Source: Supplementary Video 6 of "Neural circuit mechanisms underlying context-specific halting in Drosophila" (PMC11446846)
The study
The authors use light to activate or silence chosen neurons in adult Drosophila, together with connectome models, leg tracking and calcium imaging, to study how flies halt. BRK neurons are six ascending neurons with cell bodies in the nerve cord.

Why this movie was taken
To monitor muscles in the femur of the left front leg while BRK is activated. Muscles express the calcium sensor GCaMP6f (false colour, brighter when calcium rises); BRK neurons express CsChrimson, activated by 655 nm light aimed at the thorax. A red dot marks light ON. The femur-tibia (FeTi) joint is glued extended (left panel, about 123-147°) or flexed (right panel, about 10-27°). Labelled arrowheads, some filled and some empty, point to flexor, extensor, accessory flexor-a and accessory flexor-b. The first part (playback 0-15 s) is one-photon (1P) imaging, described as 50 Hz with 1.6 s light; the second (16-30 s) is two-photon (2P), 6 Hz with 2 s light. Played at 0.5x speed. No scale bar or clock visible in the frames supplied.

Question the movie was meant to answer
Does calcium in each femoral muscle change when BRK is activated, and does this depend on joint position?

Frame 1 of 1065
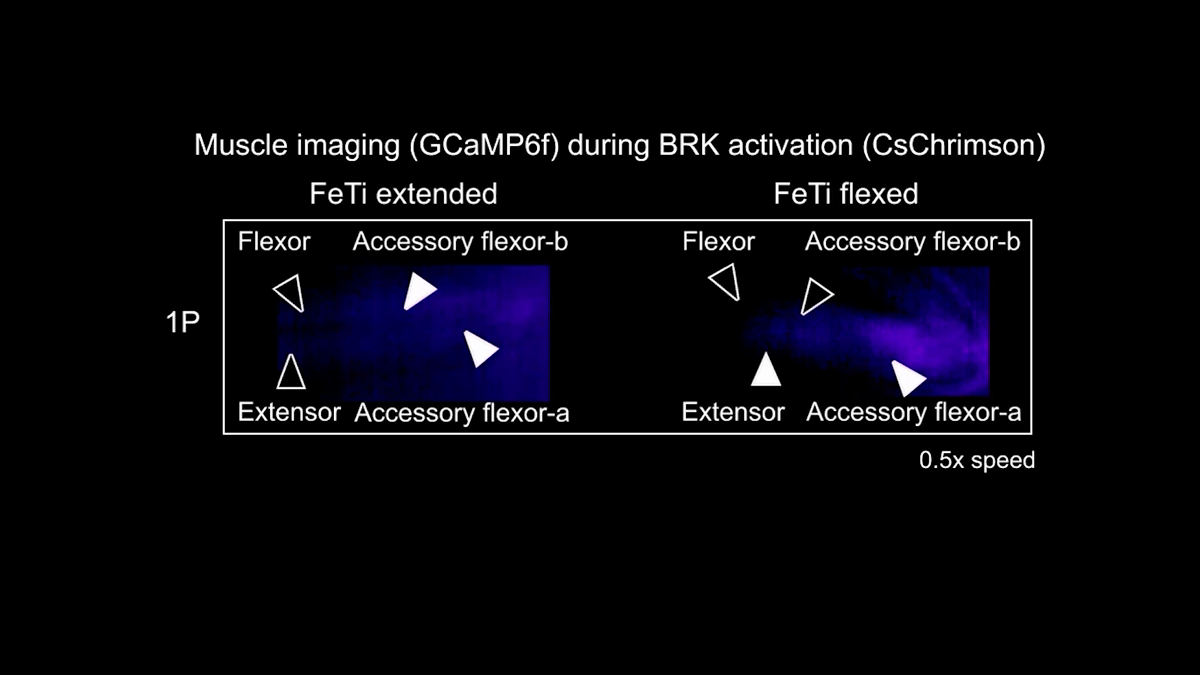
The femur of a fly's front leg houses the muscles that move the tibia: an extensor straightens the femur-tibia joint, while the main flexor and two accessory flexors bend it. Motor neurons in the nerve cord excite these fibres, and the calcium that enters and is released inside them drives contraction, so GCaMP6f reports muscle activation rather than force or movement. In insects generally, stretch and position sensors in the leg feed back onto these motor neurons, and resistance reflexes can oppose an imposed movement. BRK neurons ascend from the nerve cord and do not contact muscle themselves, so any effect of CsChrimson activation must reach the femur through motor circuits. Gluing the joint straight or bent asks whether the same command recruits different muscles depending on leg posture.

Both legs are now at baseline, with no light-ON mark. GCaMP6f is dim throughout the extended leg; in the flexed leg it is stronger around accessory flexor-a, while the flexor, extensor and accessory flexor-b regions stay dark or faint. That could be resting tone in the bent leg, but sensor expression, depth or one-photon blur could also produce it. The filled arrowheads differ between postures and probably mark muscles expected to respond, which remains to be seen.

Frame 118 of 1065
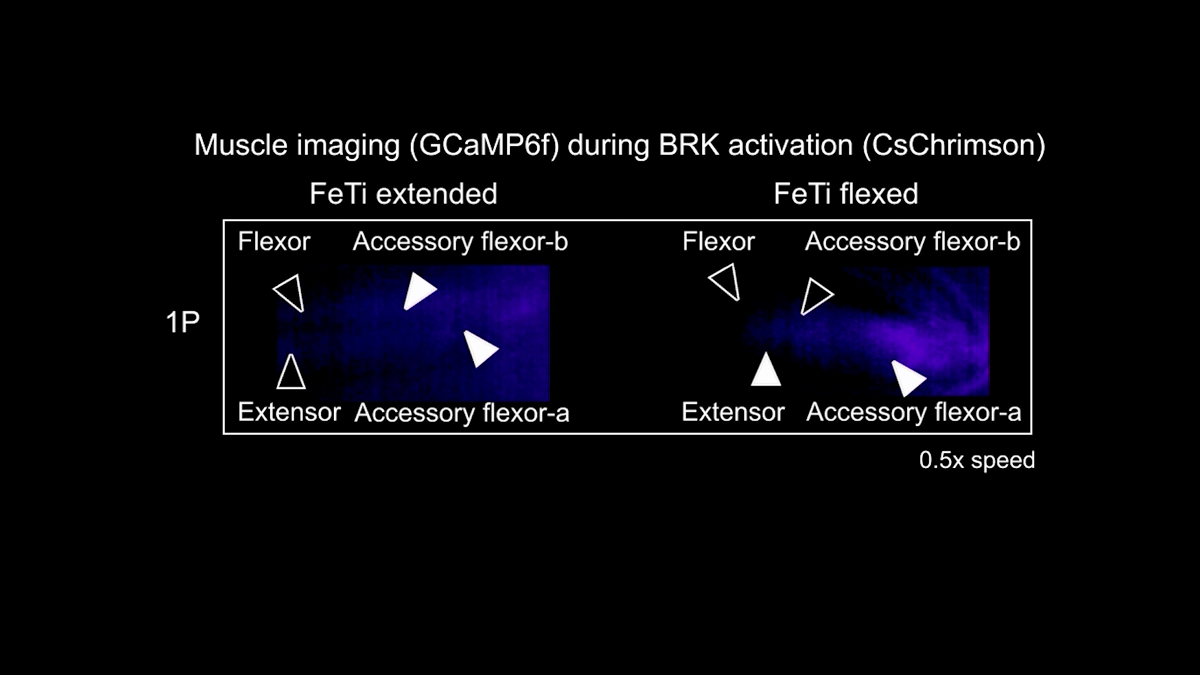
The femoral muscles stay at rest in both postures, with no light-ON mark and so no BRK drive yet. GCaMP6f remains uniformly dim in the extended leg. In the flexed leg it holds a steady, moderate level around accessory flexor-a, with only flicker-sized variation, while the flexor, extensor and accessory flexor-b show no transients.

This narrows the reading of the brighter accessory flexor-a region. A burst of fast motor neuron firing, as in a struggle against the glue, should produce a calcium rise that then decays over a fraction of a second, and none appears over this roughly 1.6 s of real time. What remains is either steady low-rate drive, probably from slow motor neurons whose closely spaced spikes the sensor would blend into a plateau, or resting sensor fluorescence and out-of-focus light, which these frames cannot separate. Slow tibia flexor motor neurons to the distal femur do fire at about 30 Hz in resting flies (PMC7347388), so such drive is plausible. The quiet baseline means that a rise locked to the light could more confidently be attributed to BRK activation.

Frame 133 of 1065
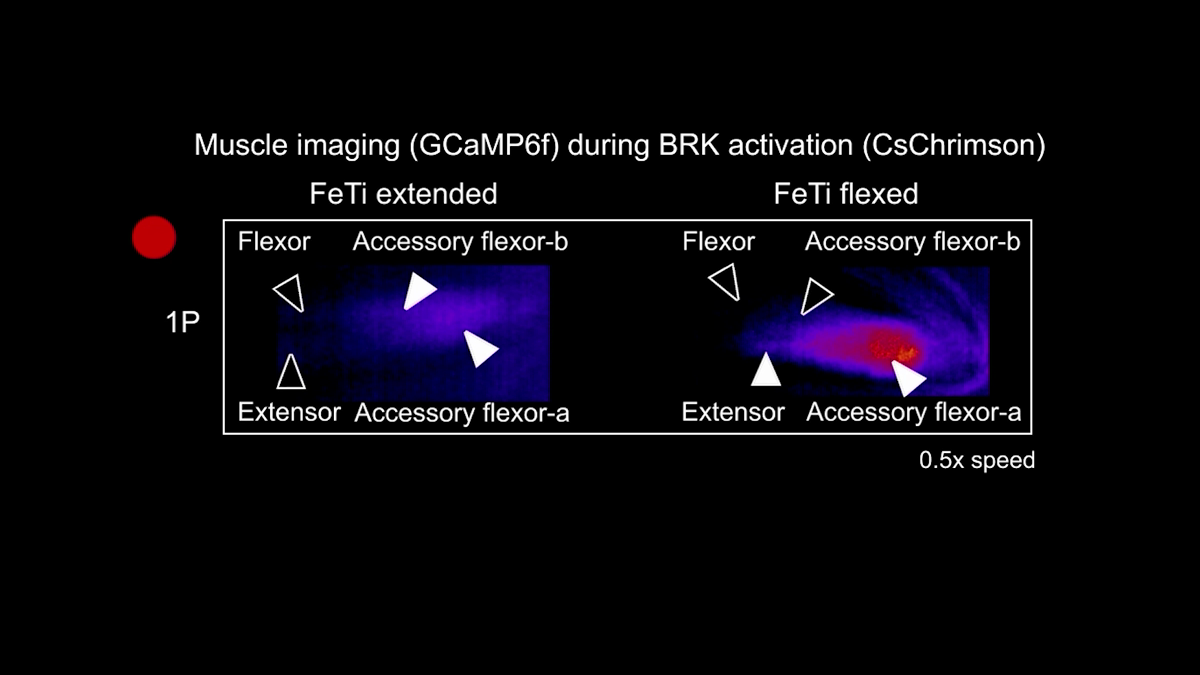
BRK activation is now driving femoral muscles in both postures, with GCaMP6f rising within about a quarter second of real time after light onset. In the flexed leg, accessory flexor-a responds first as a small focus, climbs slowly, then rises steeply as calcium signal extends along the femur toward the extensor. In the extended leg, a weaker rise builds between accessory flexor-b and accessory flexor-a. The flexor stays dark in both. This fits the filled arrowheads marking responders.

The continued growth under constant light argues against simple stimulus bleed-through, though that could contribute to the earliest step. It probably reflects BRK exciting motor neurons through nerve-cord circuits, with calcium summing over successive spikes and perhaps more motor units joining. Extensor recruitment in the bent leg would suit a resistance-like command that stiffens the joint, but one-photon blur from accessory flexor-a could produce the faint signal at its arrowhead.

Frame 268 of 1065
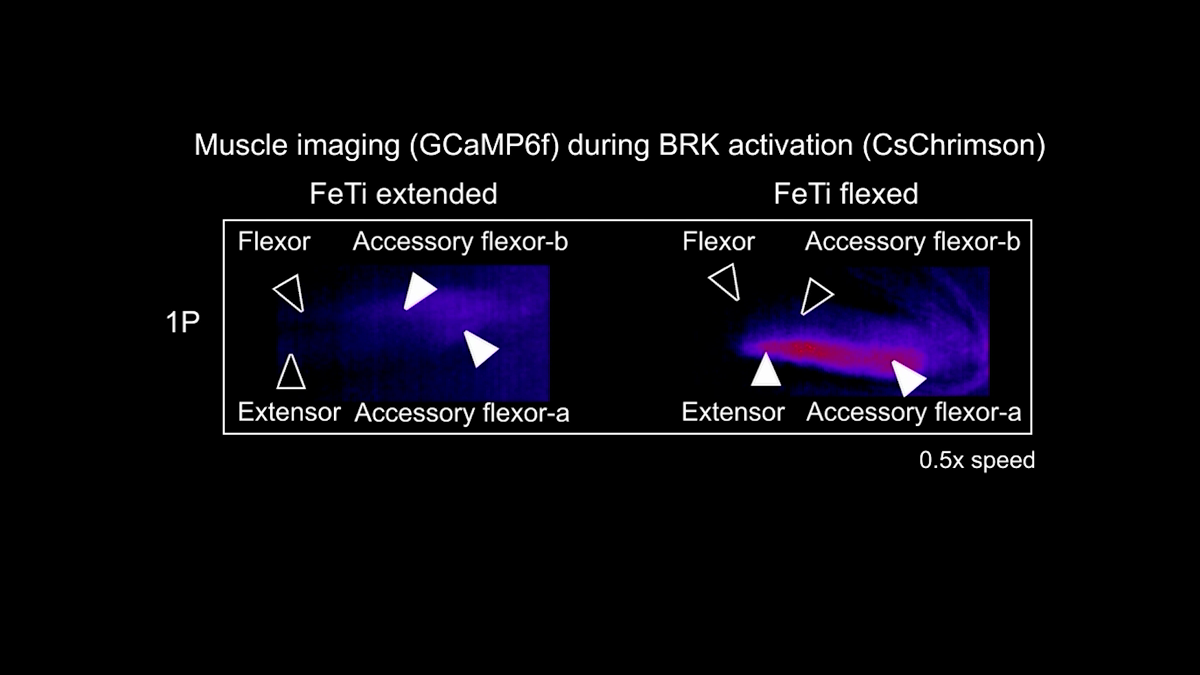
BRK activation drives the bent leg's two muscles on different time courses, which shows that the strip is not one blurred source. In the flexed leg, GCaMP6f at accessory flexor-a peaks within about 0.5 s of real time after light onset and then sags, while the extensor end keeps climbing until about 1.3 s. Blurred light should follow its source, so the late rise supports genuine extensor activity. Both ends then fall together during the last 0.3 s or so of marked light, when accessory flexor-a loses about half of its rise. The extended leg instead reaches a weaker plateau between the accessory flexors and nearly holds it until light-off. The flexor stays dark in both, and the extensor shows no clear rise in the extended leg.

The plateau in the extended leg suggests tonic motor neuron firing rather than one twitch. The early fall in the bent leg probably reflects adaptation in its motor circuits; bleaching should not spare the other leg as a rule, although the legs were recorded separately and the light mark may not be exact. After light-off, both legs keep dimming as motor drive wanes, muscle clears calcium and the sensor releases it. In the flexed leg, accessory flexor-a has faded further, leaving the strongest signal nearer the extensor. Co-activating opposing muscles would probably stiffen the joint.

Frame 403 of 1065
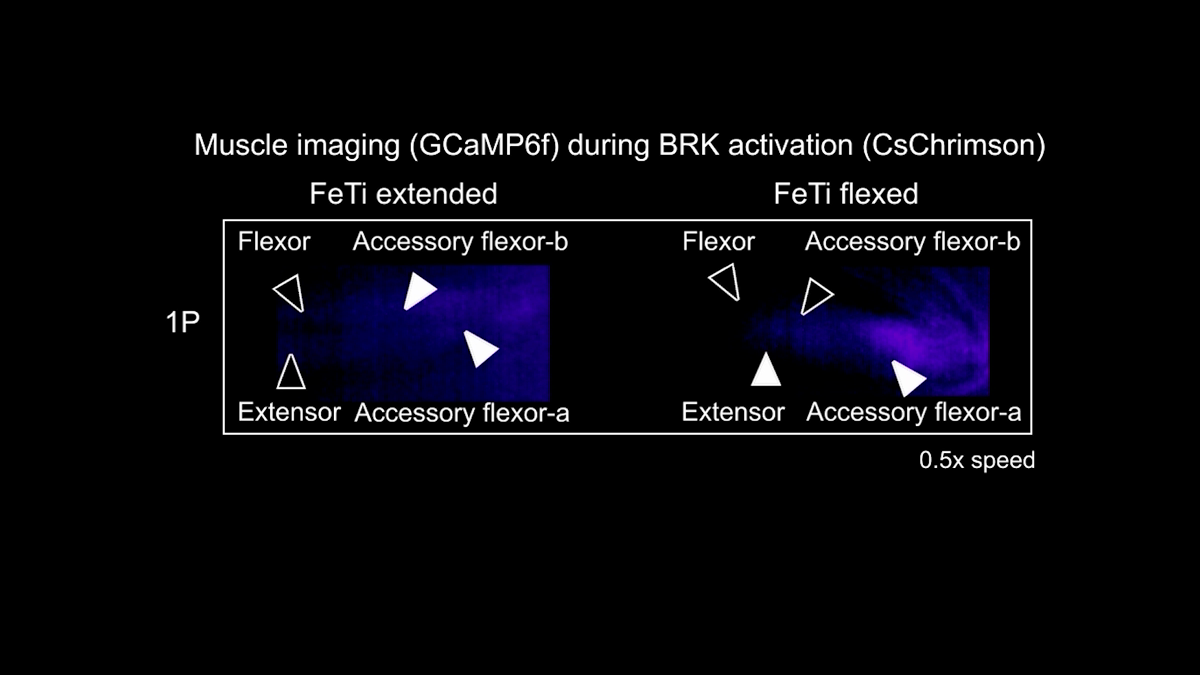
The femoral muscles relax once BRK drive ends, and they stay quiet. In the flexed leg, GCaMP6f along the strip from the extensor to accessory flexor-a collapses within about 0.5 s of real time and is back at a low, steady level about 1 s after light-off. The extended leg's weaker accessory-flexor signal fades more gradually, with accessory flexor-b settling only after nearly 2 s and a trace between the accessory flexors lasting slightly longer. No rebound or late flexor response follows, so holding the muscles active appears to need continued BRK input. The tail after light-off probably combines waning circuit activity, calcium clearance and slow sensor unbinding; its greater length in the extended leg suggests slower decline of motor drive or slower clearance there.

What remains in the bent leg resembles the pre-light glow beside accessory flexor-a. Most of it lies deeper than the strip along the femur's edge that responded, and the first BRK-evoked focus arose only at its border. I therefore doubt that it shows resting tone in the same fibres.

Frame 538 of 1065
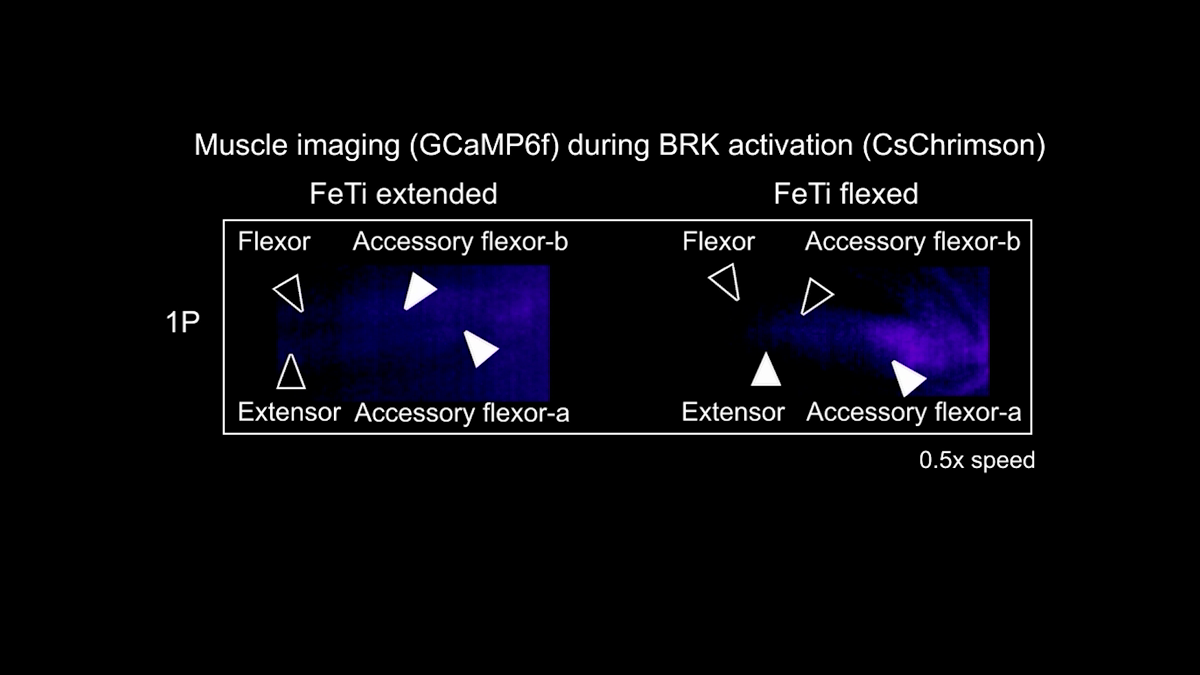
The femoral muscles stay at rest in both postures through roughly two more seconds of real time without BRK drive. GCaMP6f holds its low level in the extended leg and its moderate glow deep beside accessory flexor-a in the flexed leg, with no change clearly beyond flicker and no delayed activity in the flexor, extensor or accessory flexor-b. The halting command therefore leaves no visible lasting muscle activity in this trial.

The glued joints still hold their imposed angles, so position sensors are probably still reporting posture, yet the strip toward the extensor in the bent leg stays quiet. Posture alone is thus not enough to recruit it; it more likely shapes which motor neurons the BRK command can engage, although different legs or focal planes could also contribute to the contrast. The steady glow looks increasingly like resting sensor fluorescence, but constant low-rate motor drive remains possible.

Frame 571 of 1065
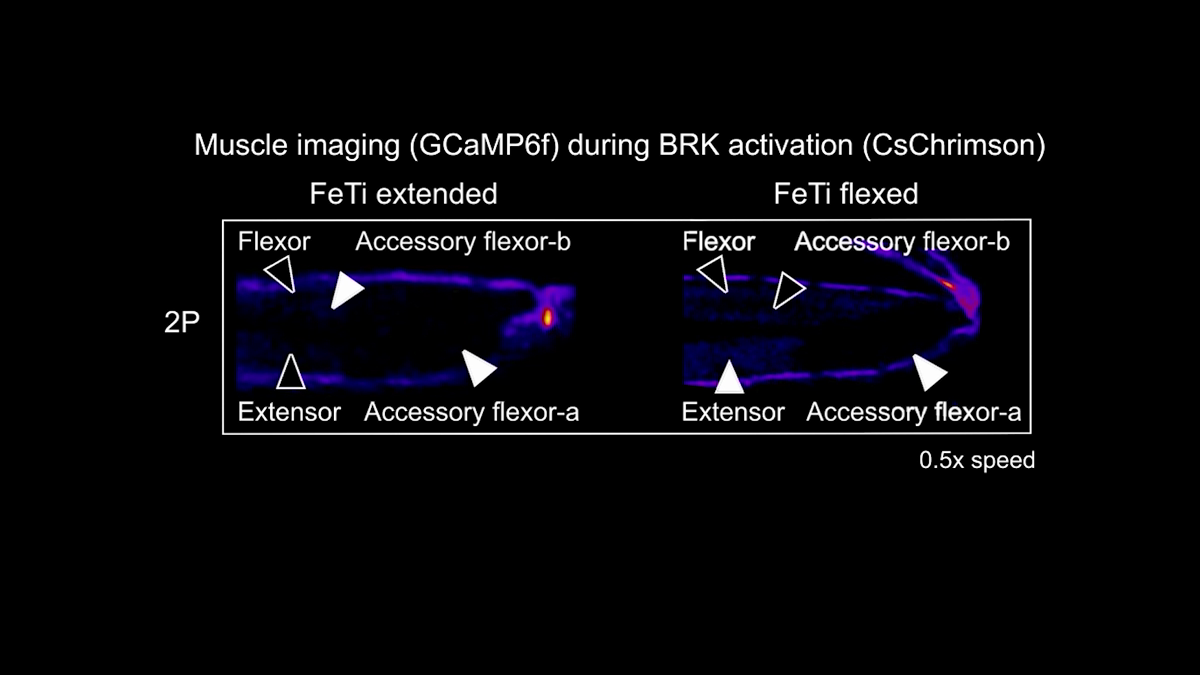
The femoral muscles are again at rest, now in a separate two-photon recording with no light-ON mark, so this is a new baseline rather than a response to BRK. Two-photon excitation confines signal to a thin plane, and the femur resolves into a bright wall around a dark interior. The strongest signal, along the wall and at the femur-tibia joint, is probably cuticle autofluorescence rather than muscle calcium; in Drosophila, leg joints are among the sites rich in resilin, an autofluorescent cuticle protein (PMC9318335). In the bent leg, the tibia's walls fold back from the joint.

Inside, GCaMP6f is only faint, near the extensor and below the flexor side in both legs, while the accessory flexor-a region is nearly dark. That weakens the idea of resting tone there and favours out-of-focus or cuticle light for the earlier one-photon glow, although the plane or fly may differ. Sectioning should now help separate extensor from accessory flexor-a activity, though 6 Hz sampling will blur onset timing.

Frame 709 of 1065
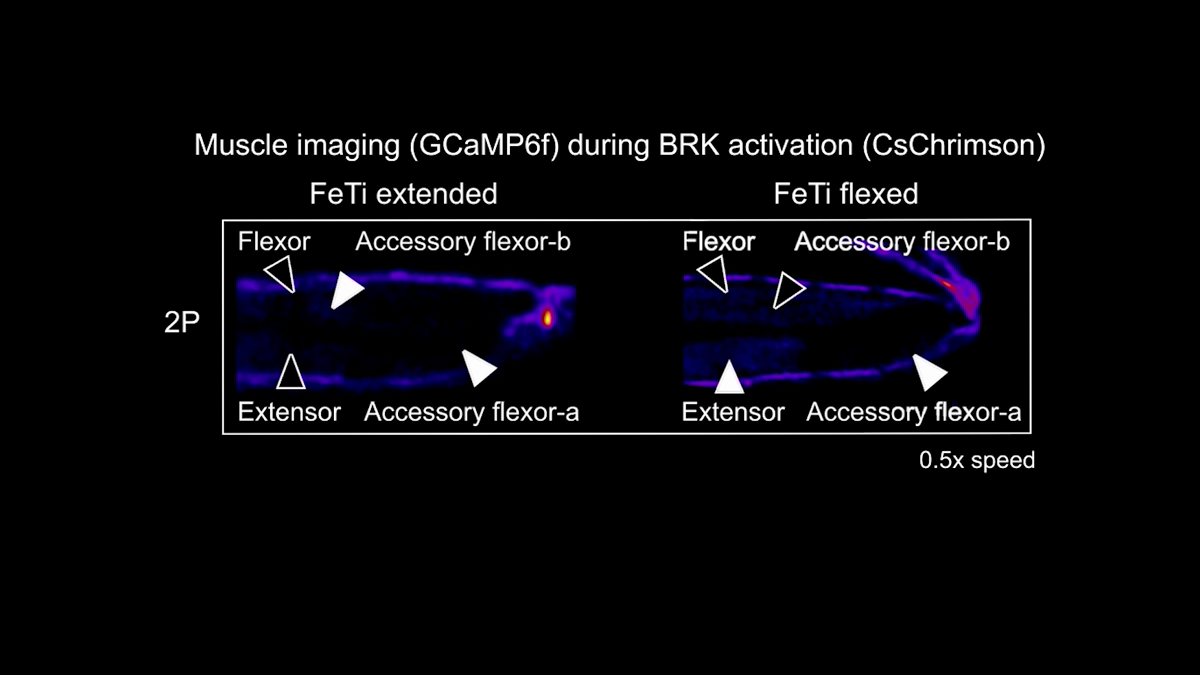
The femoral muscles stay at rest in both postures for about two seconds of real time, with no light-ON mark and no GCaMP6f change beyond flicker. The wall and joint signals also hold steady, as expected of cuticle autofluorescence, though glue could add to the joint.

In the flexed leg, two faint, stable muscle territories lie on either side of a dark core: one on the flexor side, the other beside the extensor, ending partway along the femur. The extended leg holds fainter counterparts of both in its proximal femur. Their steadiness suggests resting sensor fluorescence, although constant low-rate motor drive cannot be excluded. Because the flexor side in both legs, and the extensor side of the extended leg, probably contain sensor in this plane, a failure to brighten under BRK drive would more likely mean that those fibres were not recruited. Accessory flexor-a remains nearly dark, so a rise there should stand out. The extensor's separation from it should also make this plane a fairer test of whether the bent leg engages both muscles.

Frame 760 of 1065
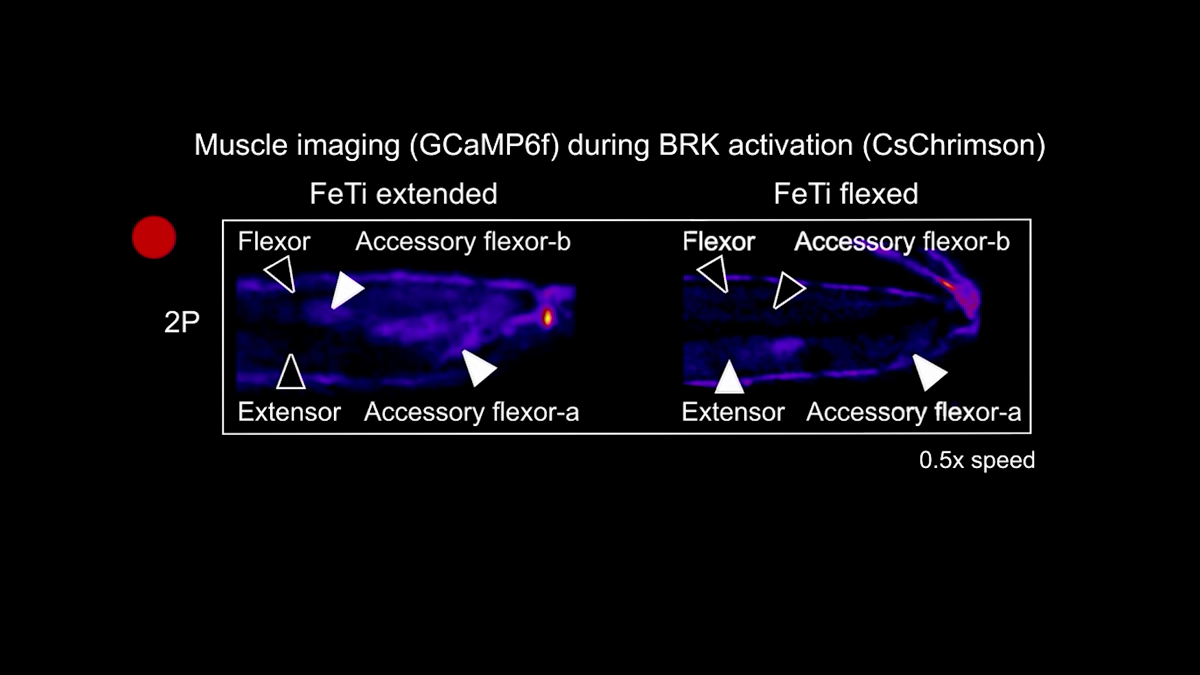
BRK drive now recruits different femoral muscles in the two postures. In the extended leg, GCaMP6f is first faintly up within about 0.25 s of light onset, then strengthens into a streak along the mid-femur and an oblique band at accessory flexor-a, with a separate patch at accessory flexor-b; the flexor and extensor territories stay at their faint resting level. The flexed leg lags: by about 0.4 s a focal rise appears at the distal edge of the extensor territory, with a fainter haze toward accessory flexor-a emerging at the same time, while the sensor-containing flexor side does not brighten.

The signal grows in selected muscles while the joint glow holds, so uniform light bleed-through is unlikely. The extensor-side focus is far stronger than the haze, so blur from accessory flexor-a is a poor explanation for it in this plane, although the patch lies at the muscle's edge. At 6 Hz the two onsets cannot be ordered; in the faster one-photon trial accessory flexor-a led the extensor by about 0.1 s. Each posture engages muscles that could oppose it, accessory flexors when extended and extensor when flexed, probably because position feedback shapes which motor neurons BRK excites.

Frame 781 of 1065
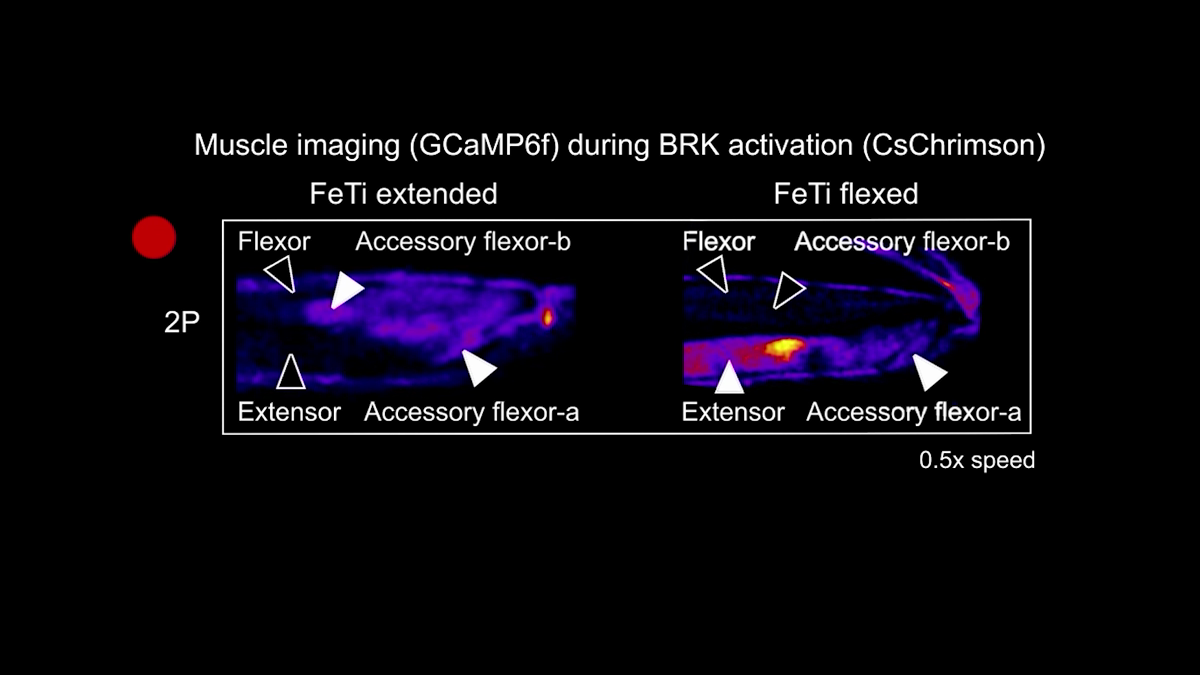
Under continued BRK drive, the flexed leg's extensor is now strongly recruited. Within about 0.3 s of real time, GCaMP6f spreads from the early distal focus through the visible extensor territory, and the focus stays brightest. The gradual climb fits calcium summing over repeated motor neuron spikes, probably with more fibres joining; the hot end could be a separate motor unit, denser innervation or more sensor.

Accessory flexor-a brightens over the same imaging frames, so it lags no further than this sampling can show, but reaches only about a quarter of the focus's displayed level. A dark spot separates the two muscles near the wall, while a weaker bridge of signal joins them on the core side. In a thin optical section, the oblique band at accessory flexor-a is unlikely to be blur from the extensor, so both muscles are probably active, though where one ends and the other begins is unclear. The flexor and accessory flexor-b regions stay at their resting level. A simple opposition rule is therefore too narrow, because the bent leg co-activates an extensor and a flexor, which would probably stiffen the joint.

In the extended leg, accessory flexors a and b keep strengthening, by roughly a third to two thirds, while the extensor does not brighten. In these recordings, accessory flexor-a responds in both postures, whereas posture appears to switch the partner between accessory flexor-b and extensor.

